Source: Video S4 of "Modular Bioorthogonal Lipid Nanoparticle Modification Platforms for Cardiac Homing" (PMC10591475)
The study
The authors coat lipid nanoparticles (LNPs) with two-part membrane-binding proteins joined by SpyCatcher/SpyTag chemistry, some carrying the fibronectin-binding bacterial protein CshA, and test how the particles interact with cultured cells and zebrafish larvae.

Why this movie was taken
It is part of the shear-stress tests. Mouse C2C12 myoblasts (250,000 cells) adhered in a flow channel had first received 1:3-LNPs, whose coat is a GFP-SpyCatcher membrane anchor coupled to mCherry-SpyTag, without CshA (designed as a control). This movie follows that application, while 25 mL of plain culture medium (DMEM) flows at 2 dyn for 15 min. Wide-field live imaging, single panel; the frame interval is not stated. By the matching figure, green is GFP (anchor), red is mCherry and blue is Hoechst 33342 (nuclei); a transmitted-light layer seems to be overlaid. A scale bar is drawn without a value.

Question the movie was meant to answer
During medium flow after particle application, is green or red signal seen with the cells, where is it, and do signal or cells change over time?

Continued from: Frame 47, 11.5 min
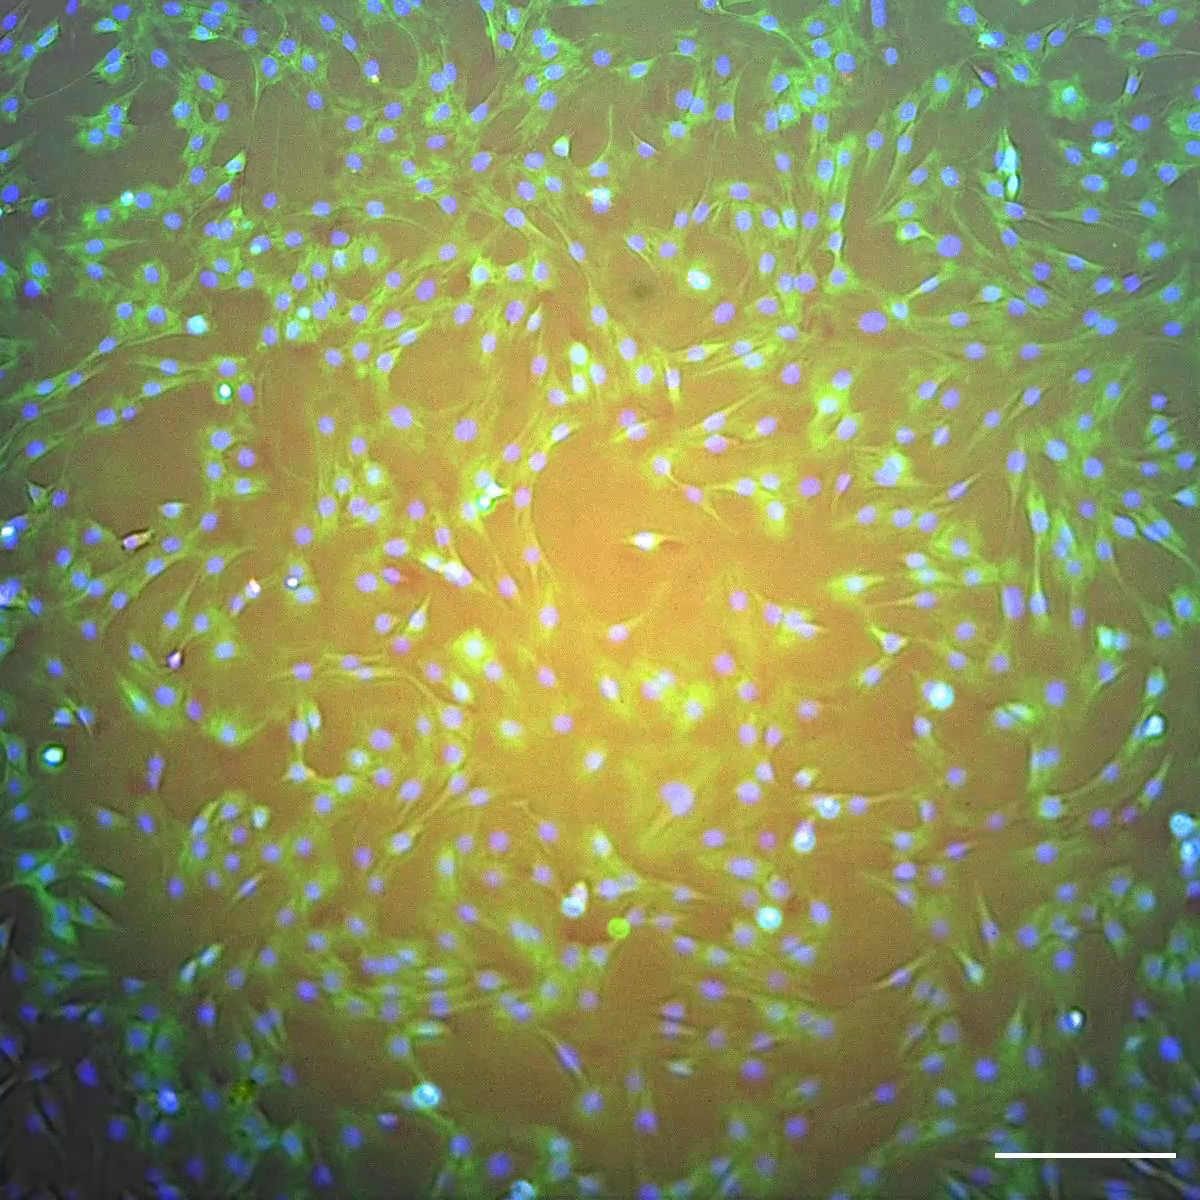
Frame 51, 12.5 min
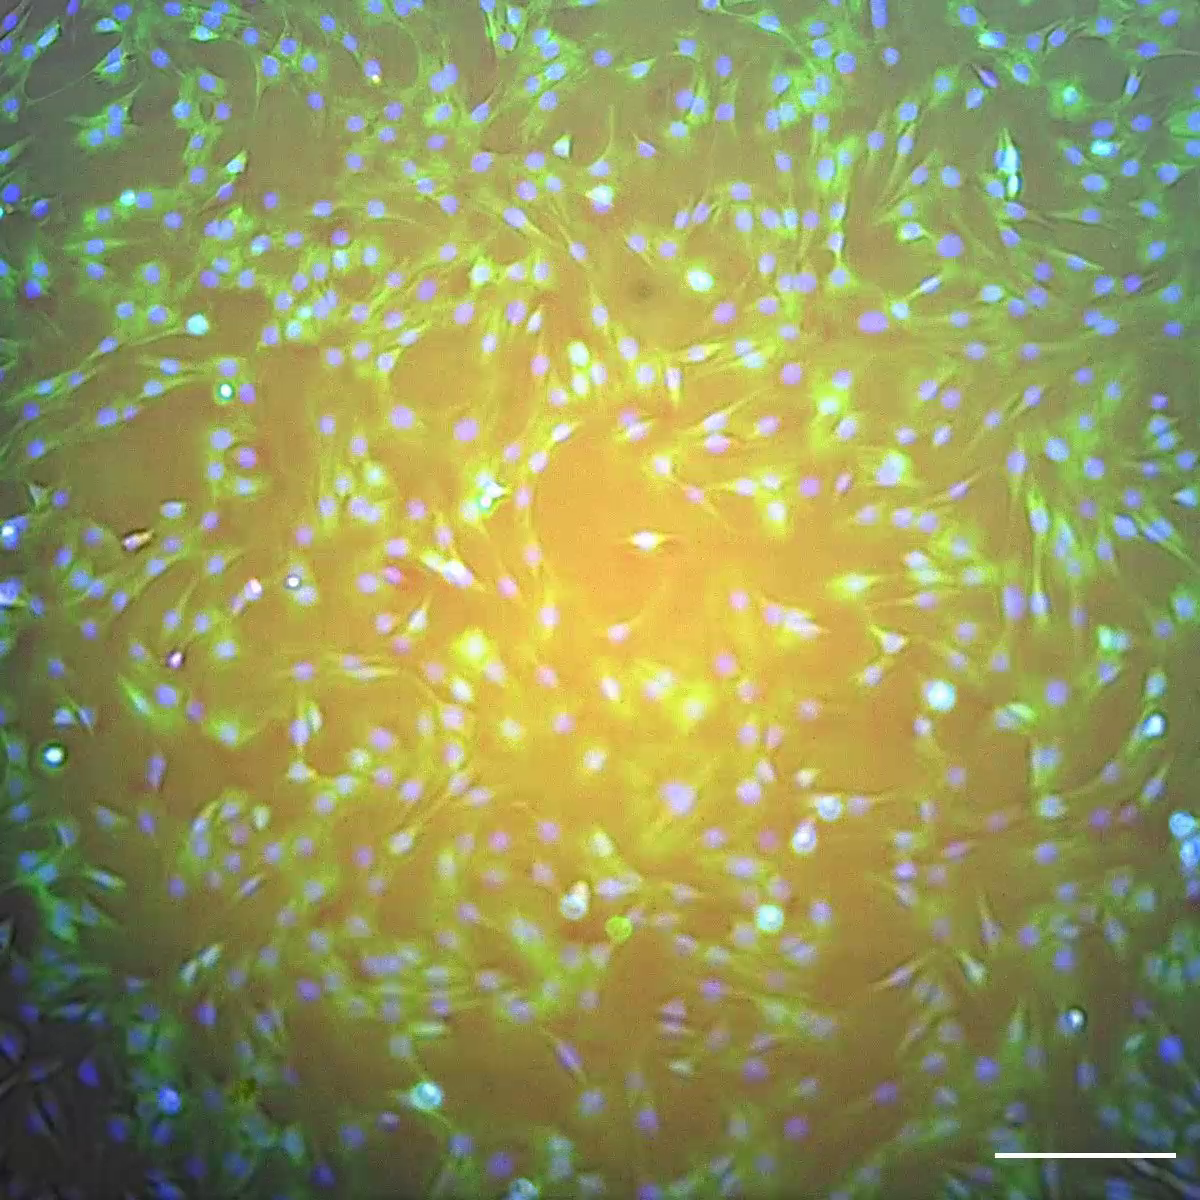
The C2C12 layer holds its adhesions through another minute of flow. The spindle-shaped cell stays alone on the bare floor of the central gap with both processes out, the gap-edge cells and the giant cell stay spread, and the rounded cells lower in the layer remain attached. No further cell has followed the one lost near 10 min, so that loss still looks like a single poor attachment failing.

The GFP- and mCherry-channel signals are nearly steady until 12.2 min, then rise together by 12.5 min, over cells and empty floor alike. Endocytosis usually takes minutes and would load cells rather than bare gaps, so a jump within seconds is more likely changed exposure or display, or possibly a pulse of fluorescent medium. The giant cell's streaks fade into this glow as fine detail softens across the layer, which does not show its cytoskeleton disassembling or anchor leaving. Such a late rise also argues against steady coat washout.

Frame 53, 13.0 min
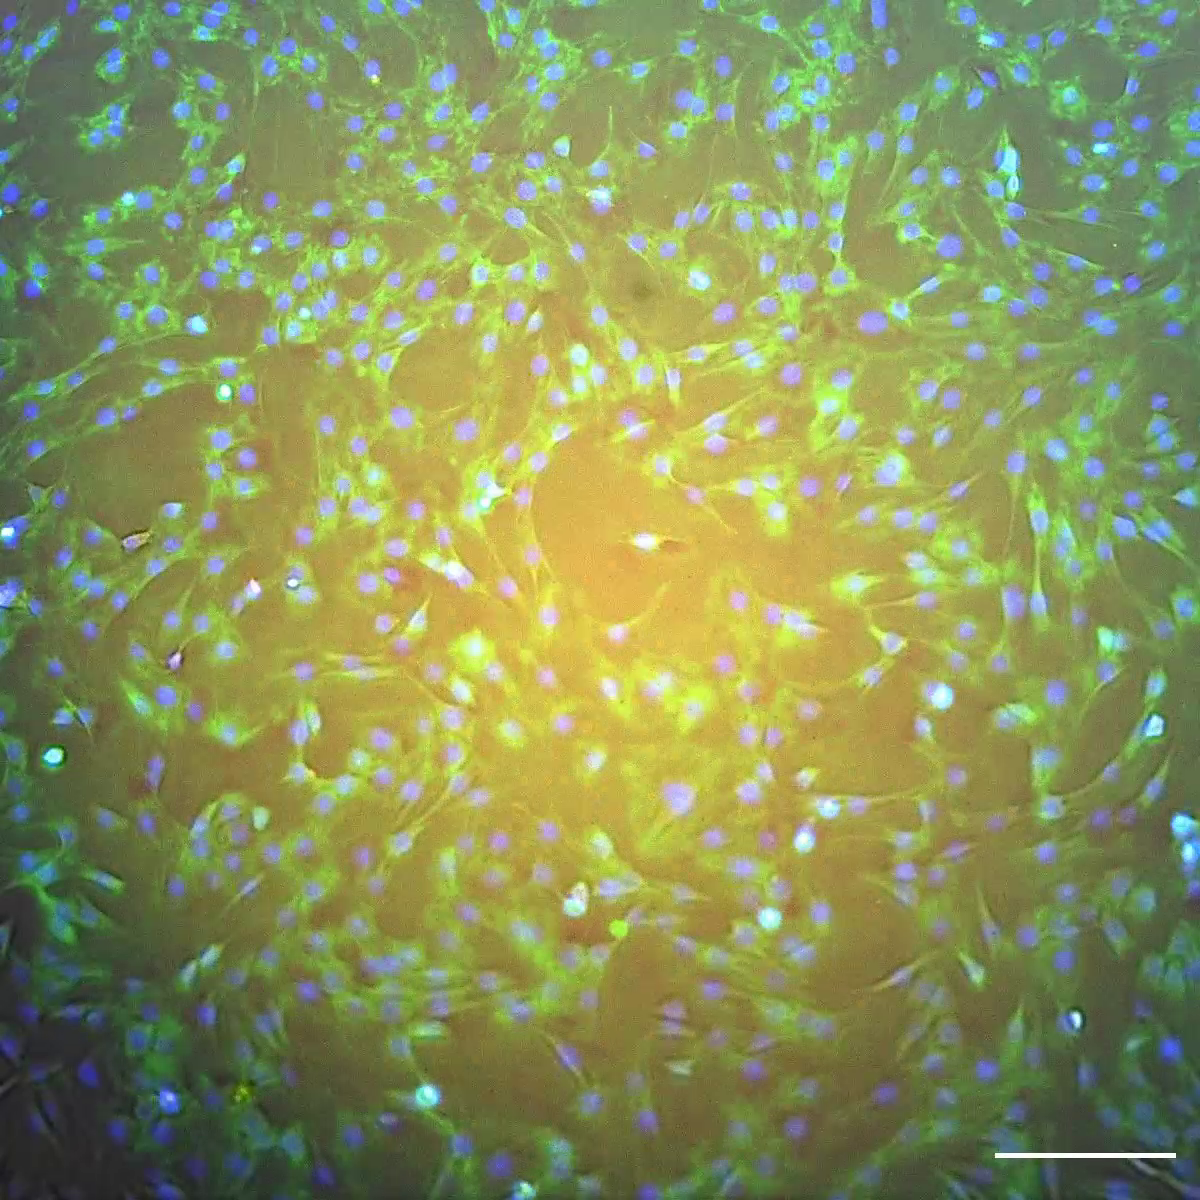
The C2C12 layer keeps its adhesions. The lone spindle cell in the central gap, the gap-edge cells and the giant cell hold their positions, and the thin curved processes around bare floor are intact. Their return to view supports defocus as the cause of the earlier softening.

Little changes until 12.8 min, then by 13.0 min GFP-channel detail sharpens across the layer as the haze eases, while the Hoechst-stained nuclei do not. Myoblasts could not reshape everywhere at once in seconds, so the plane of focus probably moved between the images of the two channels. In the upper cells, GFP-channel signal now appears as grainy, speckled patches around nuclei and along edges and processes, largely sparing nuclei, much as the grain looked at the start. Membrane-bound clumps or endosomes are plausible, though autofluorescent granules or image sharpening could look similar. Sudden clarity is not new uptake, and mCherry shows no matching speckle.

The GFP-channel body beside the lower gap tightens into a compact spot without moving, which fits a stuck fragment or particle clump.

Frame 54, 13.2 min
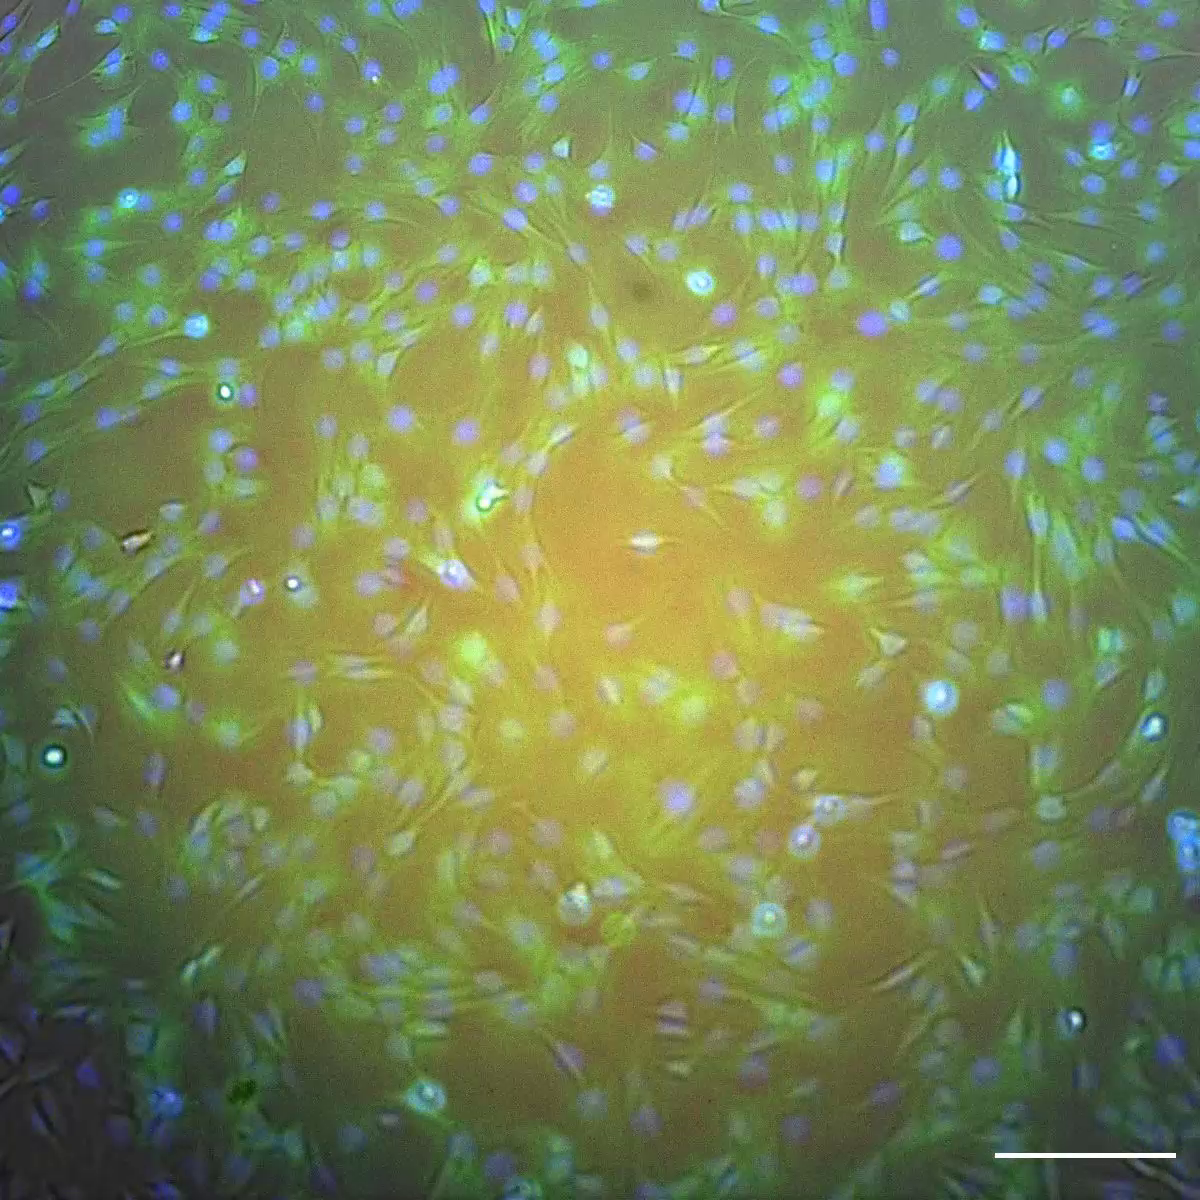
The myoblasts keep their adhesions, and the layer's changed look comes from a shift of focus, not from cell behaviour. Nuclei and GFP-channel signal blur everywhere within seconds, but the lone spindle cell, gap-edge cells and giant cell's nucleus stay in place. Rings appear around small rounded cells without any detaching, so they are not newly rounding up.

The GFP-channel speckle around nuclei and along processes spreads back into a smooth glow, too fast and too uniform for particles to be endocytosed or rinsed off. The compact body beside the lower gap likewise widens into a pale disc, as a small fluorescent clump or fragment would out of focus.

Dark-edged streaks return along cells as the speckle goes, so the streaks I treated as GFP-channel pattern were probably partly transmitted-light contrast, and their persistence was weak evidence for retained anchor. The mCherry-channel haze stays smooth over cells and floor, still with no general cell-bound pattern.

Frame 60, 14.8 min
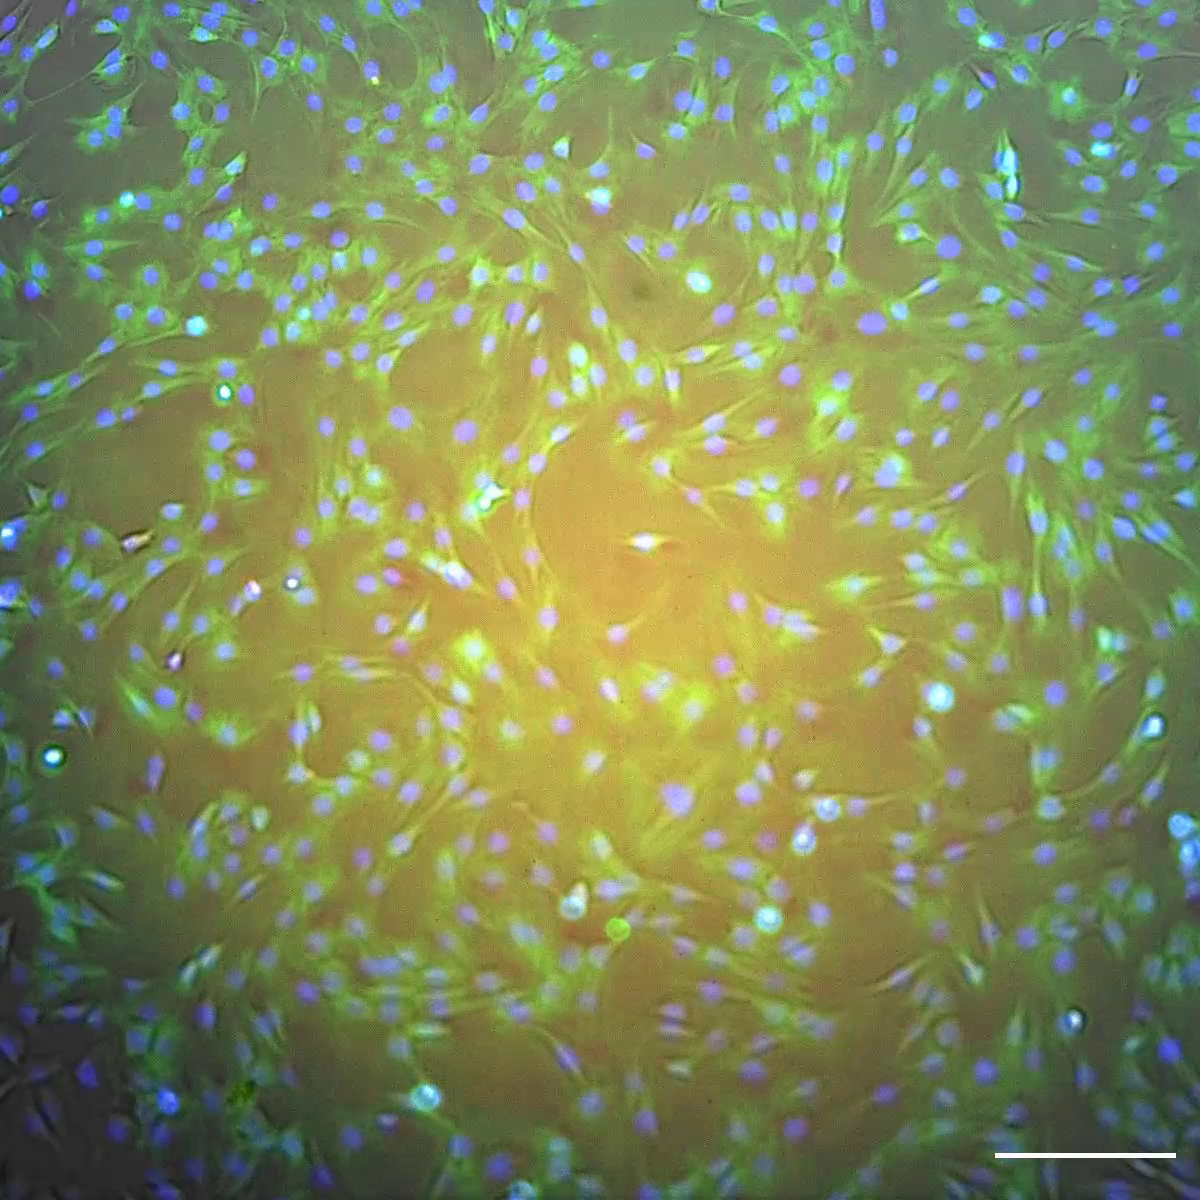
The C2C12 layer reaches the end of the roughly 15 min flow with its adhesions essentially intact. When nuclei sharpen by 13.5 min, the lone spindle cell, the gap-edge cells, the giant cell and the rounded cells are all where they were, and the rings around rounded cells shrink back. This supports focus, not cell rounding, as the cause of the earlier change. The body lost near 10 min remains the only clear detachment I followed.

GFP-channel signal sharpens together with the nuclei, around them and along processes, and stays stronger over cells than over gap floors. Its source therefore lies mainly in or on the cells. The layer does not regain its starting sharpness, however, and the GFP-channel contrast between cells and floor is now roughly a quarter lower than at the start in the upper cells and about half lower in the lower ones. It has declined gradually, in step with the blurring and most where focus is worst, so defocus probably explains much of it, but slow anchor loss or bleaching cannot be excluded. Retained anchor and autofluorescence still both fit without an untreated control.

The mCherry-channel haze dips slightly at 13.5 min, then returns over cells and floor, with no progressive washout. Beyond rare stationary deposits, the myoblasts show no convincing mCherry, so intact two-part coat on them is not demonstrated.

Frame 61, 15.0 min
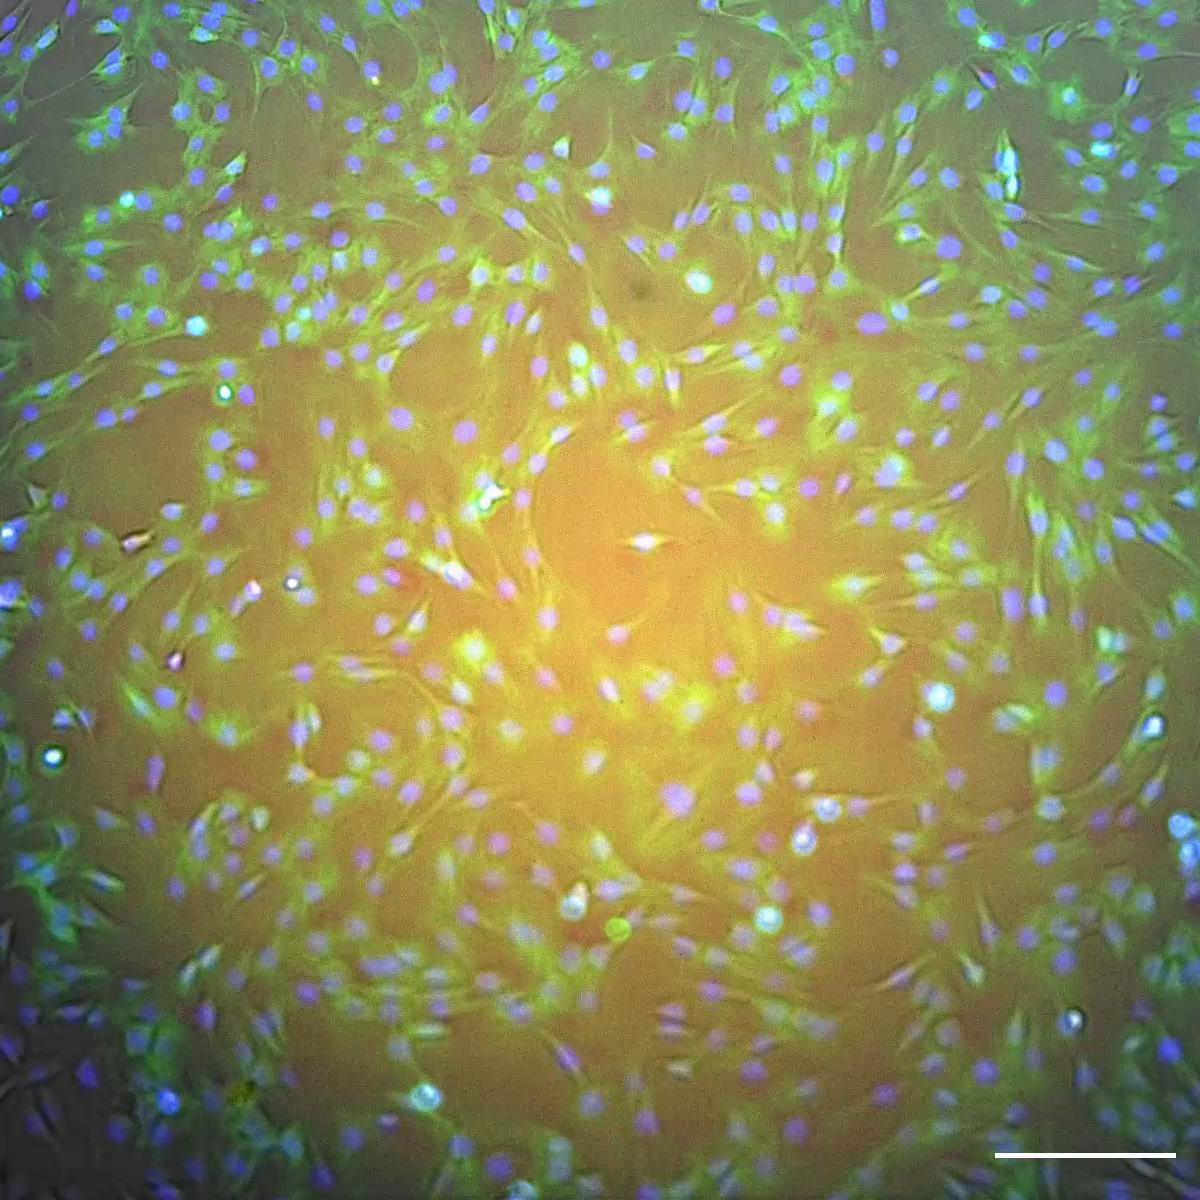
The C2C12 myoblasts finish the flow with no visible change in this last quarter minute: the lone spindle cell keeps both processes on bare floor, the gap-edge cells and giant cell stay spread, and the rounded cells remain attached.

The mCherry-channel haze rises again over nuclei, cytoplasm and empty floor alike, while the GFP channel stays level. Particles binding to myoblasts would brighten cells and spare the floor, and intact coat should raise both signals, so this is not late uptake. By now 25 mL of DMEM has probably replaced the channel's contents many times, so coat left free in the medium should be nearly gone. A strong haze at the end therefore speaks against washout as the main control of this glow, and favours constant background with a fluctuating display baseline.

GFP-channel signal keeps its pattern around nuclei and along processes, so at least part of its source survives the shear, whether anchor or autofluorescence. The small mCherry-channel patch left of the gap persists as a rare exception.

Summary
C2C12 myoblasts hold the channel floor through adhesions known to couple integrins to the cytoskeleton, and they withstand about 15 min of gentle medium flow here. Spread cells, slender processes and a giant cell keep their places from 0.0 to 15.0 min. The one clear loss is a rounded, Hoechst-stained body in the central gap. It is intact at 9.5 min, shows only its Hoechst image at 9.8 min, and is gone by 10.0 min, so it probably let go while that frame's channels were being recorded. Its spindle-shaped neighbour stays attached, so weak individual adhesion probably explains the loss.

The 1:3-LNP coat lacks the fibronectin-binding CshA, so little specific retention is expected. GFP-channel signal nevertheless stays with cell bodies and processes throughout, as grain at 0.0 min, smoother as focus drifts from about 2 min, and speckled again at 13.0 min. Its source at least partly survives flow, but could be anchor or autofluorescence. The mCherry-channel haze sinks to its lowest at 9.5 min, then returns and is strong at 15.0 min, over cells and bare floor alike. Its jumps add a nearly even step to the floor and leave cell contrast unchanged, which fits a changing display baseline better than coat washing away or entering cells.

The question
The movie answers this partly. GFP-channel signal accompanies most cells, around nuclei and along processes, from 0.0 to 15.0 min. Its contrast against the floor declines by roughly a quarter to a half, most where focus is worst, so loss from the cells can be neither shown nor excluded; no gain is seen. mCherry-channel signal is mainly haze over cells and gaps, with only rare local patches, so general cell-bound mCherry is not shown. The bright GFP-channel streaks that flowing material leaves in two other flow recordings of this study are absent here, so this medium carries no visible aggregates. The cells keep their positions, except the body lost between 9.8 and 10.0 min. Focus drift, baseline shifts and weak signal in the far lower-left corner limit measurement. Without untreated cells at the same settings, GFP cannot be assigned to particles, nor CshA's effect judged.

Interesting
The body lost near 10 min kept extra mCherry-channel signal until it left. It may have been a dying cell that trapped protein or autofluoresced. Its loss is nearly certain, its cause is not. Annexin V and a membrane-impermeant dye during flow, with untreated cells, would test this.

GFP-channel grain at 0.0 min and perinuclear speckle at 13.0 min may be the same structures, visible when focus allows. If so, they predate the flow: bound clumps, endosomes or autofluorescent granules. Confidence is low. Confocal stacks with endosome markers, surface quenching and uncoated particles, under fixed display and focus, would separate these.

The giant cell's lobed or paired nucleus, seen at 0.0 min and still large later, could reflect failed division or early fusion. Its size is clear, its origin unknown. Tracking it backward, a membrane stain to count nuclei per cell, and myogenin or myosin heavy chain staining would help.

